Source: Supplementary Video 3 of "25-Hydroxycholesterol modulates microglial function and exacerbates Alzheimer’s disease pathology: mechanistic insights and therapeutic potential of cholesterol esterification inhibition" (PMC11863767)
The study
The authors test how a cholesterol metabolite, 25-hydroxycholesterol, and Avasimibe, an inhibitor of cholesterol esterification, affect microglia, the brain's resident immune cells, in cultures and in mice, including the 5XFAD amyloid model of Alzheimer's disease.

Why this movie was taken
It tests Avasimibe in aged 5XFAD mice. Microglia carry GFP (green; CX3CR1-GFP/+) and are filmed by two-photon microscopy through thinned skull over the somatosensory cortex of living, anaesthetised mice. A 15 µm spot is damaged with the laser. Three panels, left to right: wild type with vehicle (WT_Veh), 5XFAD transgenic with vehicle (TG_Veh), 5XFAD transgenic with Avasimibe (TG_Ava). The supplementary caption also mentions 25-hydroxycholesterol, but no panel label does. Stacks of 50 planes, 1 µm apart, were taken every minute for about an hour; the printed clock runs from 0 to about 59 min. The file has more frames than time points. Scale bar 30 µm.

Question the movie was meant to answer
How do microglia behave around a local laser injury over an hour, and does this differ with genotype or Avasimibe treatment?

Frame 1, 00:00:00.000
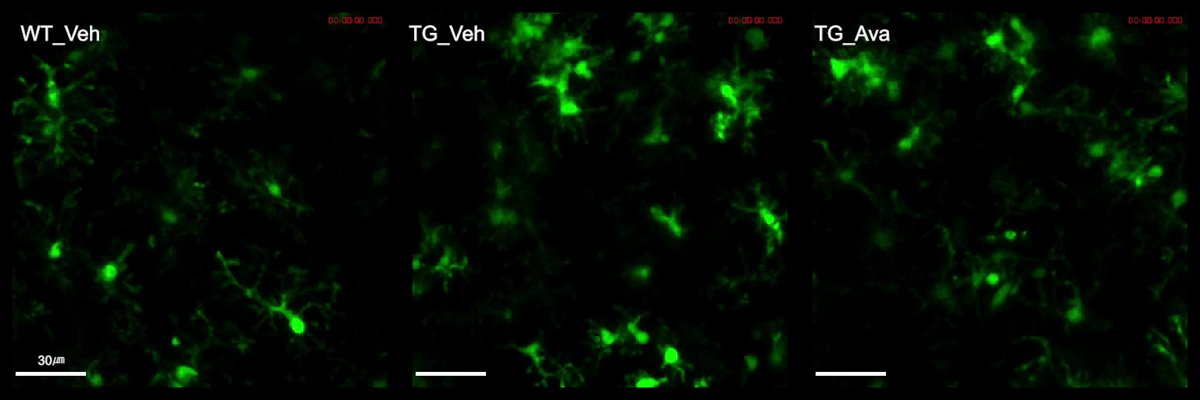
Microglia, the immune cells of the brain itself, each hold a territory of cortex and survey it with fine branches that continually extend and retract while the cell body stays put. GFP made from the CX3CR1 locus fills these cells, so it outlines soma and processes, while neurons, astrocytes, vessels and any amyloid stay invisible. In other work, a small laser burn releases ATP, and its breakdown product ADP acts on microglial P2Y12 receptors; nearby cells then send processes to the wound within minutes and wall it off. The experiment asks whether aged 5XFAD microglia still do this, and whether blocking cholesterol esterification with Avasimibe changes it.

At time zero, no panel shows processes converging on a common point, so the collective response has not visibly begun. Wild-type microglia stand apart, with compact somata and thin branches; one sends a long, branched process toward mid-field, which may be ordinary surveillance or an early reaction. In the vehicle-treated 5XFAD cortex, many cells are bunched, with thick, short processes, a reactive form probably gathered around unlabelled plaques, and no wound can be picked out. The Avasimibe-treated cortex also has clusters, alongside some long, slender processes, and a faint, smooth patch roughly 12 µm across already lies mid-field. That patch is probably the burn itself, since laser injuries leave an autofluorescent core (PMC7769883). With one field per condition, these starting differences, including how visible the wound is, cannot yet be credited to genotype or drug.

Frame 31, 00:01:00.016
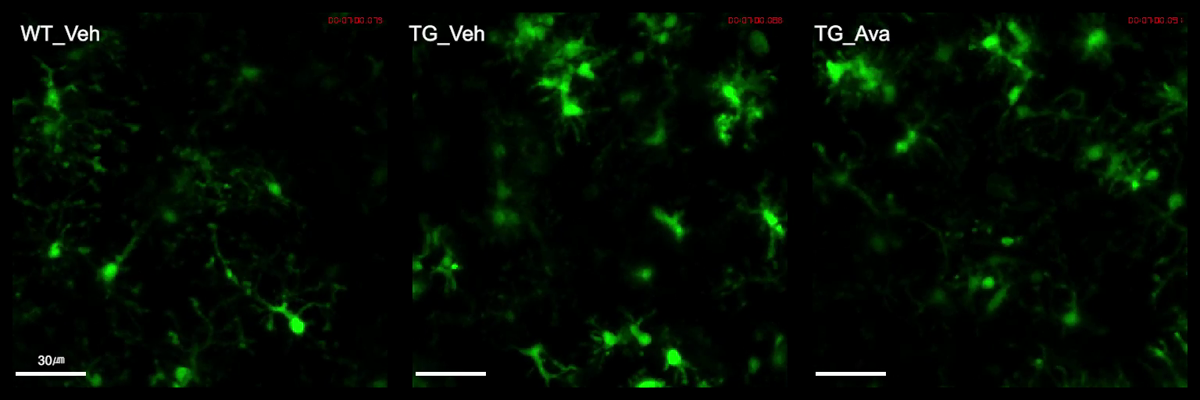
Wild-type microglia have begun a directed response by sending out processes while their somata stay in place. The printed clock reads about 7 min here, not the 1 min in the label. One cell on the lower left lengthens a single thick process toward mid-field by roughly 15–20 µm, a few µm per minute. The upper-left cell's branches acquire swollen tips and spread inward, and fine processes multiply beside the cell right of centre. This gradual, multi-cell polarisation looks more like a response to a shared signal than random surveillance. ATP/ADP sensed by P2Y12, driving actin-based growth, is the likely cause, though neither is imaged. No closed wall has formed.

Vehicle-treated 5XFAD clusters barely change, but a very faint round patch about 6–8 µm across appears mid-field from about 4–6 min, and a thin process from a cell above it reaches down toward it. This may be the first, weak sign of a response there. With Avasimibe, slender processes from the cells above advance toward the unchanged pale patch without touching it. The 5XFAD responses look weaker than the wild type's, but differences in injury depth or local cell density remain possible, and a drug effect is not established.

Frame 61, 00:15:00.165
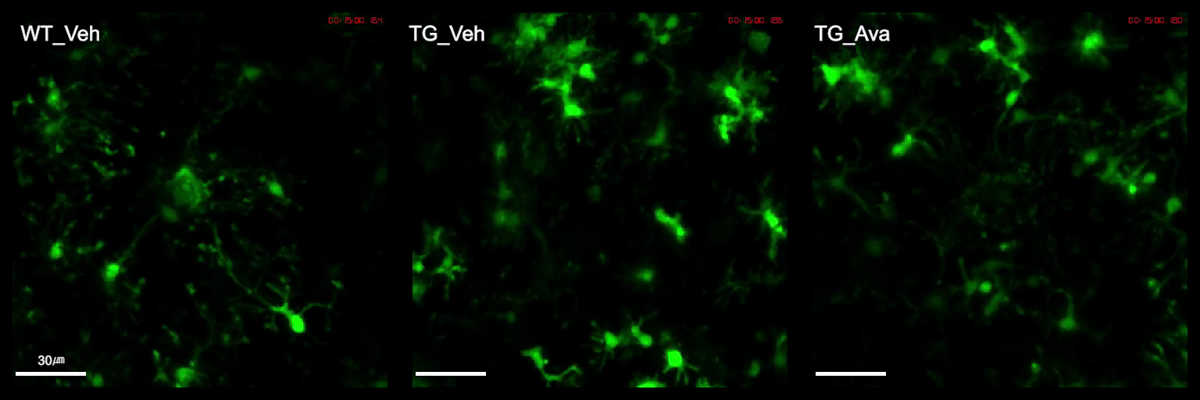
Wild-type microglia have now closed in on the wound. Between about 7 and 15 min, process tips gather first as an arc along its upper and right sides, then fill in to a dense ball about 15 µm across, matching the laser spot. The cell to its right, and probably others, supply tips while every soma stays put, so the cells rearrange their arbors rather than migrate. The gradual, edge-first build-up argues against simple burn autofluorescence. In other work, such tips pack together into a barrier that limits leakage and can engulf debris, but neither function is shown here.

Avasimibe-treated 5XFAD microglia converge later: from about 10 min, beaded tips on slender processes from several sides form a loose ring 30–35 µm across around the pale mid-field patch, without a compact ball. This suggests that they still sense a directional signal. Vehicle-treated 5XFAD cells respond too, but sparsely. The faint mid-field patch brightens steadily into a small round body about 6 µm across, and a process from the cell above grows down to within a few µm of it, while the clusters only twitch locally. In other amyloid mice, microglia near plaques send fewer processes to a laser wound (PMC3620049), and reduced P2Y12 on reactive cells could be one reason. A deeper or weaker injury could also explain the small body.

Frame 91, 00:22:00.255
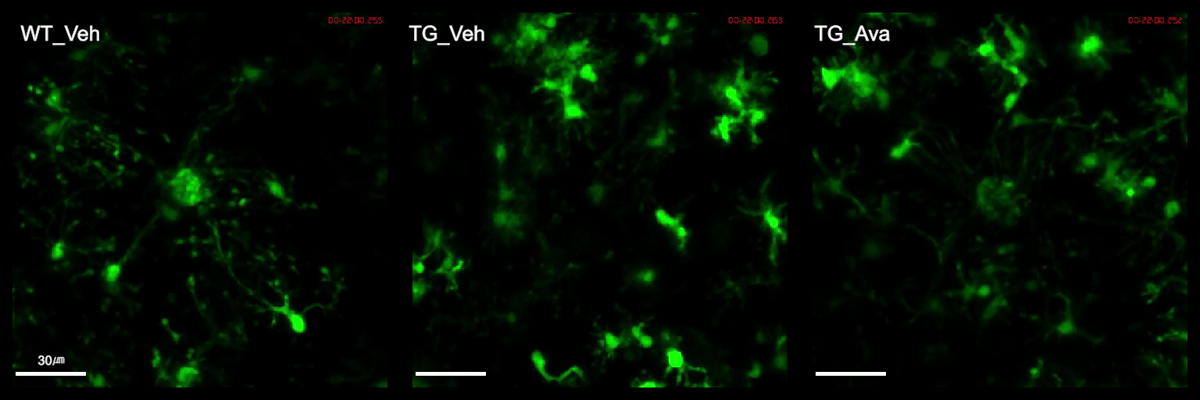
Avasimibe-treated 5XFAD microglia now complete the convergence that wild-type cells had achieved by about 15 min. Their process tips, first a loose ring roughly 30 µm across, close inward over the pale patch to a granular ball of about 18–20 µm, most clearly defined from about 18–20 min. Long, thin strands from neighbouring cells, especially those above the wound, run toward it while the somata keep their places. The patch itself did not advance; the moving front was the ring of tips around it. Inward closure fits tips climbing a purine gradient, though the gradient is not imaged.

The wild-type ball keeps its size but becomes brighter and more granular, probably because more tips arrive and pack together, so that response has moved from recruitment to consolidation.

Vehicle-treated 5XFAD microglia make slower headway. The small mid-field body roughly doubles in brightness and widens slightly, to about 7 µm, and several thin strands from two cells above and to its upper right now run toward it; the large clusters still only remodel locally. It grows outward from a small core rather than closing in as a ring, so few cells may be contributing, or only the edge of a deeper wound may be in view. Because the treated cortex also has clusters yet responds, clustering alone need not abolish chemotaxis. Enhancement by Avasimibe is plausible, but one field each cannot exclude differences in injury or imaging depth.

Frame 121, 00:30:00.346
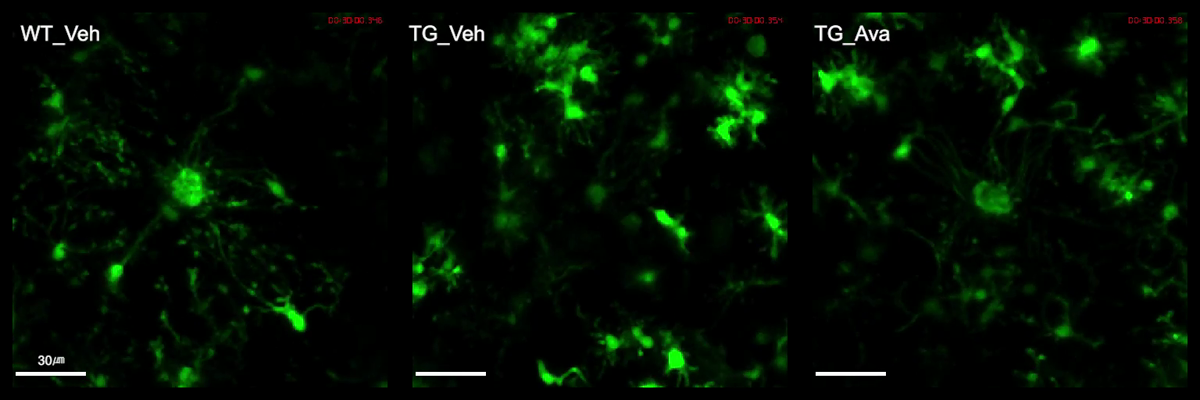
Avasimibe-treated 5XFAD microglia now move from recruitment to consolidation, as the wild-type cells did earlier. Their loose, granular ball of tips tightens from roughly 20 by 17 µm to 18 by 13 µm and becomes brighter and smoother, with a stronger rim. Most of the shrinkage happens by about 28 min, while brightness keeps rising. The cell up and to the left of the wound keeps several thin, nearly parallel processes running into the ball, and its soma stays in place. One cell can thus commit many branches at once. The tips probably press together against the damaged core, but denser GFP cannot show whether they seal it or engulf debris.

Wild-type microglia hold their ball at about the same size while it still brightens, with feeder processes attached, so tips are probably still packing in.

Vehicle-treated 5XFAD microglia also build, on a smaller scale: the mid-field body brightens by about half again to roughly 8 µm across, and strands from the two cells above it now reach its edge. Continued growth together with arriving strands makes sparse wound coverage more likely than a deeper soma. A separate, faint GFP-positive body enters beside this small ball, passes its lower edge at about 28 min and moves on about 12 µm in the next two minutes without stopping. It travels as a free cell, not as a process, and is probably a blood-derived leukocyte.

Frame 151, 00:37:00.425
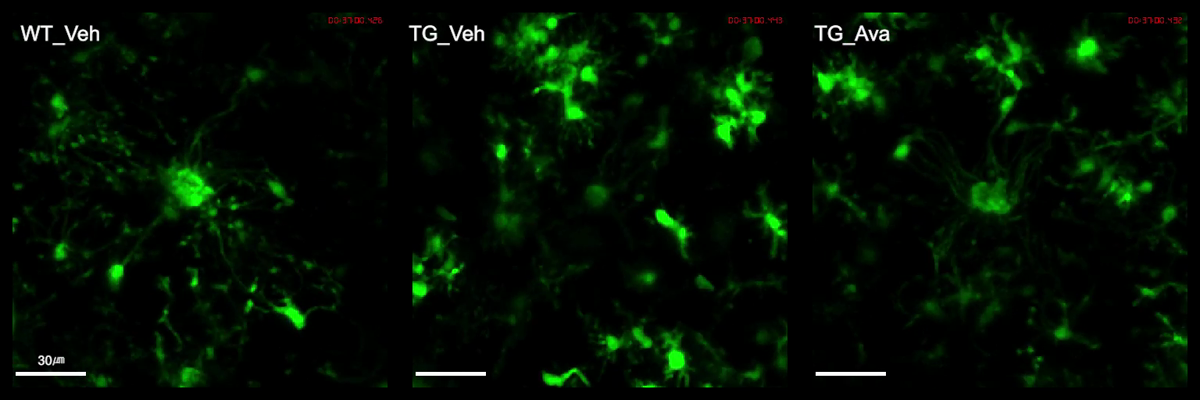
Wild-type microglia are still adding to their barrier. From about 32 min, process tips gather on the lower-right flank of the ball and fuse visually into a bright lobe, lengthening it along that side from roughly 16 to 18 µm while its other axis stays near 13 µm. The added tips lie on the side facing the lower-right cell, which keeps a long, thin process running toward the wound and carries swollen branch ends. It probably contributes, though several arbors overlap there. Somata stay put, so late growth still comes from processes. A lingering purine signal, or signals from the first responders, could sustain it.

Avasimibe-treated 5XFAD microglia keep their ball at about the same size as it brightens further, but its smooth outline becomes lobed, with faint strands more evident below it. The tips evidently remain mobile after packing together.

Vehicle-treated 5XFAD microglia continue to enlarge their small ball, which brightens by about a quarter and reaches roughly 9 µm across, with feeder strands from the two cells above it. Meanwhile the free GFP-positive cell crawls on, away from the wound, at about 6 µm per minute, passing between the elongated microglial cell and the dim cell below it. This is much faster than the somata around it, which do not move.

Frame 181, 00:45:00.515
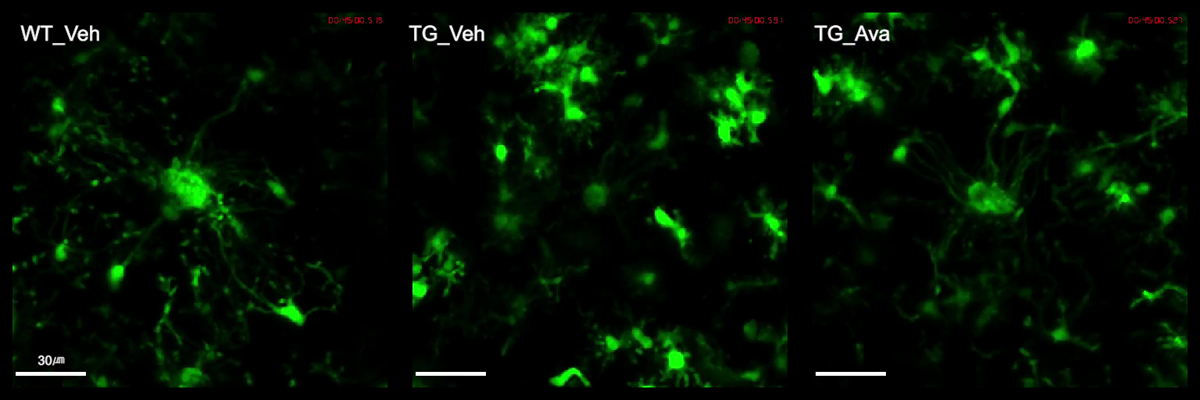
Wild-type microglia are still feeding tips into their barrier, though more slowly, and now mainly along its lower-right side. There, bulbous process ends a few µm from the ball gather and brighten between about 40 and 43 min, then line up as a beaded chain touching its edge by 45 min. The long process from the lower-right cell runs to this chain, while the swollen side branches near its soma become less prominent. That cell is probably redirecting branch membrane and cytoplasm toward the wound, although overlapping arbors prevent certain assignment. Its soma stays put. The main ball barely widens, so this is local reinforcement by late arrivals rather than renewed recruitment from all sides.

Avasimibe-treated 5XFAD microglia keep their feeder strands while their ball spreads sideways, from about 18 to 20 µm or a little more, and its lobes blend into a flatter mass. New tips join its lower-right edge, so this barrier is also still being extended.

Vehicle-treated 5XFAD microglia thicken their small ball further, to about 9–10 µm, with strands from above and to the right attached; it approaches a plateau well below the other two in size. The free GFP-positive cell moves on until about 43 min and then nearly halts beside a stationary body at the lower right, creeping only 1–2 µm per minute.

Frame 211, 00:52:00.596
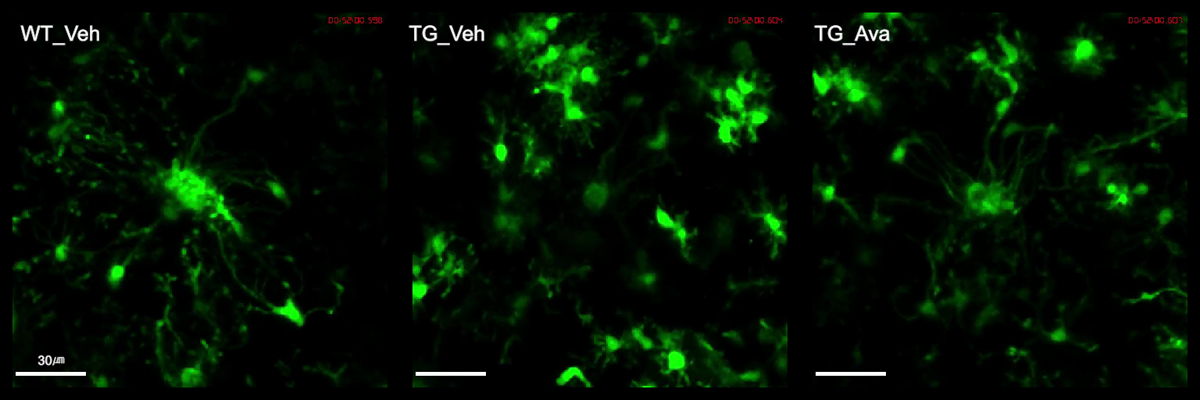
Wild-type microglia are now consolidating their late-arriving tips. The beaded chain on the lower-right side of the ball fills in, first near the ball and then outward, becoming a nearly continuous tail about 20 µm long by 51–52 min. Neighbouring tips probably swell and press together, although this resolution cannot separate packing from true contact. The main ball barely changes, and the long process from the lower-right cell still leads to the tail.

Recruitment has not fully stopped: a forked process below the wound becomes linked to beads on its wound side as a thin extension of roughly 10–15 µm, mostly by about 49 min, then hardly advances. A weak directional cue may therefore persist, though ordinary surveillance could also produce this single extension.

Avasimibe-treated 5XFAD microglia keep their feeder strands as the ball, about 22 µm wide since 46 min, shifts between a flat mass and a looser shape. Vehicle-treated 5XFAD microglia hold their small ball, about 10 µm across, at nearly constant brightness, so a late catch-up looks increasingly unlikely within this hour.

Two free GFP-positive cells now move through that vehicle-treated cortex. The first turns back from its halt and creeps away. A second enters beside the wound at 46 min, slips along the ball's lower edge by 48 min and then follows nearly the course the first took about 20 min earlier, at 6–8 µm per minute. A shared route suggests an unlabelled vessel.

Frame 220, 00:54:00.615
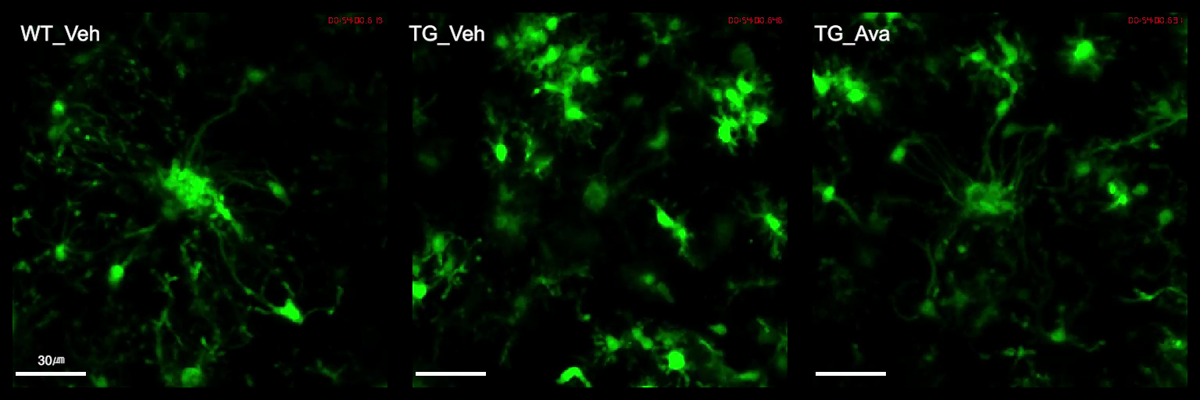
Vehicle-treated 5XFAD microglia are still able to move their processes, but most are not turning them toward the wound. Over these two minutes, the elongated cell right of mid-field swings and brightens a thin tip up and to the left while its opposite process reshapes, so it probes at both ends rather than polarising. The small wound ball, with its few strands from the cells above and to the right, gains no new coverage. Motility is therefore present while commitment is sparse: the likely deficit is in sensing or following an injury cue, perhaps through low P2Y12, rather than a general loss of movement. A weak or out-of-plane injury still fits too.

The second free GFP-positive cell, having passed the wound, crosses the dim cell below the elongated one and emerges on its far side at 54 min, so it briefly looks like a blunt projection of that cell. It covers about 16 µm in two minutes, faster than a microglial process usually grows, and its continuous course from the wound's edge shows that it is a separate cell.

Wild-type microglia hold their ball and beaded tail with little change. Avasimibe-treated cells keep their feeder strands as their ball flattens again, continuing its back-and-forth remodelling without net growth.

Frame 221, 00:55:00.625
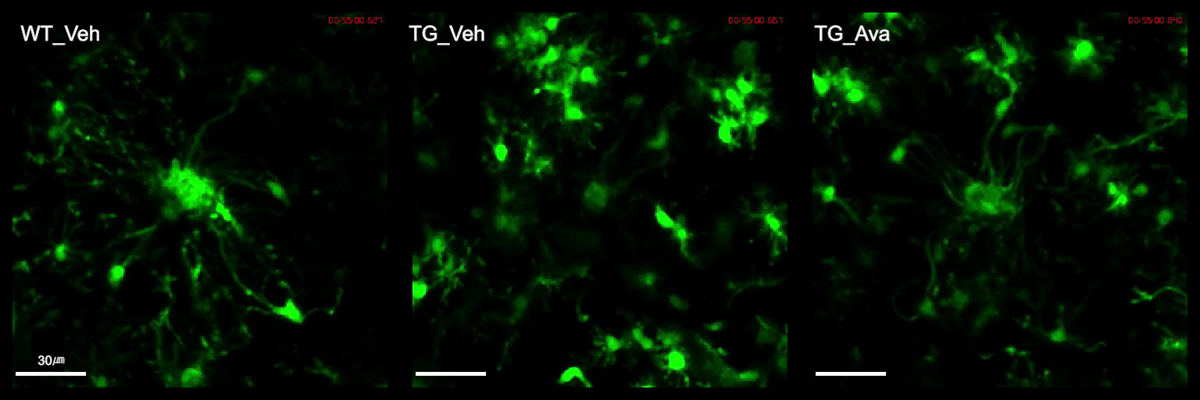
A small GFP-positive cell is travelling through the vehicle-treated 5XFAD cortex. It now lies clear of the dim cell it crossed, as an oval about 8 µm long, having moved roughly 7–8 µm farther from the wound in a minute, while its neighbour stays put. That speed is too fast for a resident microglial soma. CX3CR1 also drives GFP in blood monocytes, which in microvessels of other organs patrol the wall at roughly 9–12 µm per minute (PMC5742122), only slightly faster, so a patrolling monocyte is my best guess. Vessels are unlabelled, and another motile leukocyte remains possible. The earlier free cell, a second small body ahead of it, is creeping slowly toward it.

The elongated microglial cell withdraws the tip it had just extended by about 3 µm, which fits reversible probing rather than commitment to a cue. The small wound ball gains no coverage. Wild-type and Avasimibe-treated microglia essentially hold their barriers and feeder processes.

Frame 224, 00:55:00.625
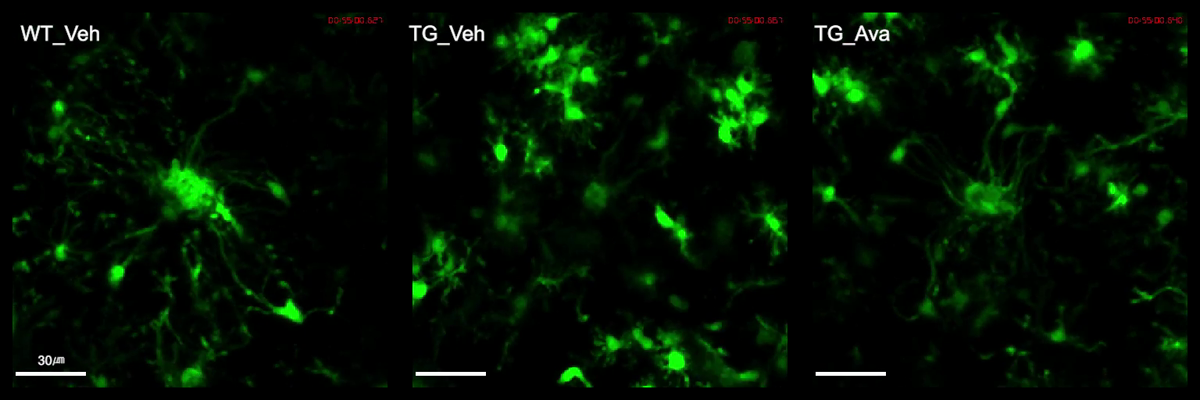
The microglia show no change here because the printed clock stays at 55 min: these frames repeat one time point, so they cannot show whether the barriers are stable or whether the small travelling cell in the vehicle-treated 5XFAD cortex has stopped.

The held moment does show that Avasimibe-treated microglia do not all take part equally. Cells above and to the upper left of the wound are linked to the ball by long, thin strands, whereas a bright cell roughly 55 µm to its right keeps short, thick processes and has no clear strand reaching it. Such a cell may be more reactive, with less P2Y12, or simply beyond the effective reach of the purine signal; a thin connection too dim to see is also possible. If Avasimibe does restore the response, it therefore probably does so in only some cells, though the drug's effect remains unproven from one field.

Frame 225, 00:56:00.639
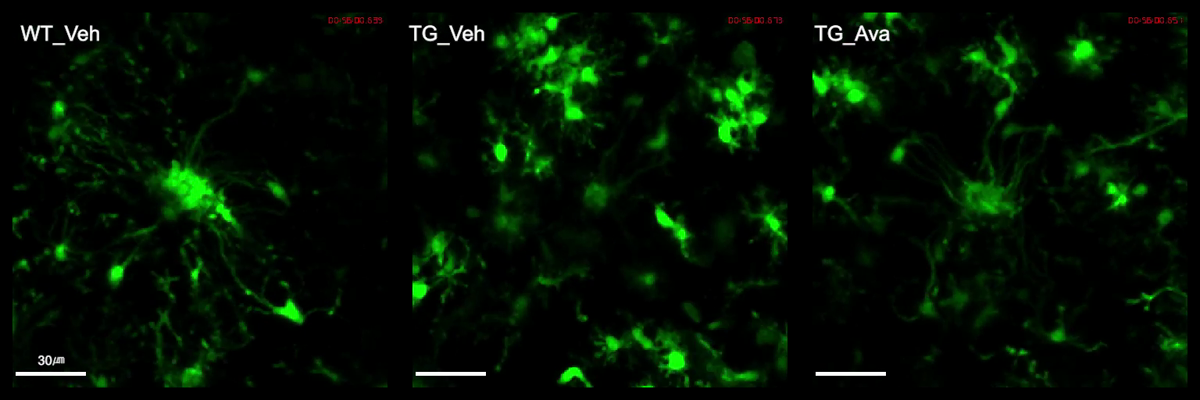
The small GFP-positive cell in the vehicle-treated 5XFAD cortex keeps travelling. It moves another 7 µm or so in the same direction, away from the wound, in one minute. Its oval body stays intact and lengthens slightly to about 9 µm, with its long axis along its path. Persistent travel at this pace makes a passive fragment unlikely and fits a patrolling monocyte guided by a vessel wall, although the vessel is unlabelled and a T or NK cell, subsets of which can also express CX3CR1 (PMC5742122), remains possible. The first free cell, roughly 11 µm ahead, has all but stopped. Both earlier slid past the edge of the small wound ball without pausing, so neither seems to have been captured by the wound.

Resident microglia around them still only probe: somata stay put, and a forked process to the right loses much of its faint lower branch, by retraction or a shift in depth. Wild-type microglia hold their barrier and tail. Avasimibe-treated cells keep their feeders while their ball looks slightly looser, within its earlier fluctuations.

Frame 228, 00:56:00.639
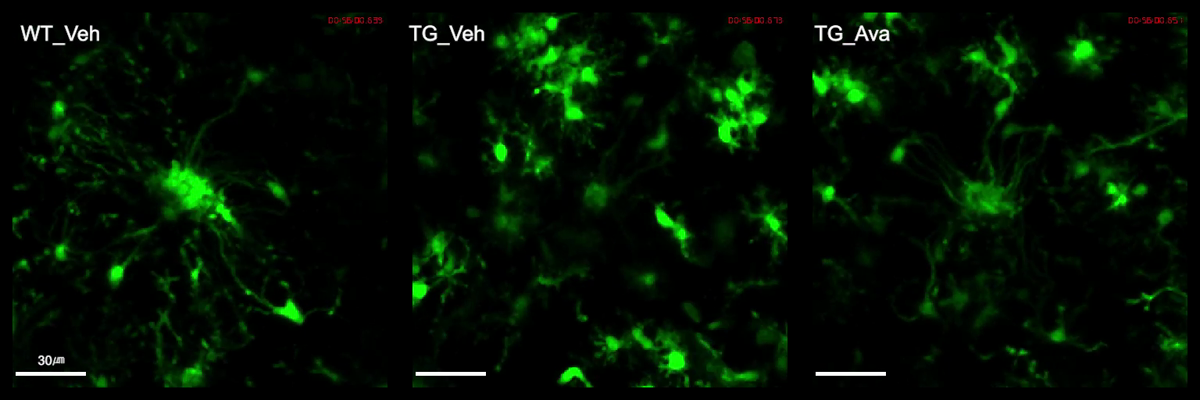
The microglia show no change here, because the printed clock stays at 56 min and the frames repeat one time point. They cannot show whether the barriers are stable or whether the small travelling cell in the vehicle-treated 5XFAD cortex has paused.

The held moment does show how strongly wild-type cells stay polarised almost an hour after injury. Many roughly parallel, beaded processes from the upper left point at the ball, and a cell to its lower left aims its clearest process the same way. Yet small star-shaped arbors below the wound keep branches in several directions, so some territory probably remains under ordinary surveillance while neighbours commit to the wound. The ball itself is lumpy, with small dimmer pockets between bright parts, which fits many swollen tips packed together rather than one fused mass. The pockets could also be engulfed debris, but unlabelled material cannot be identified.

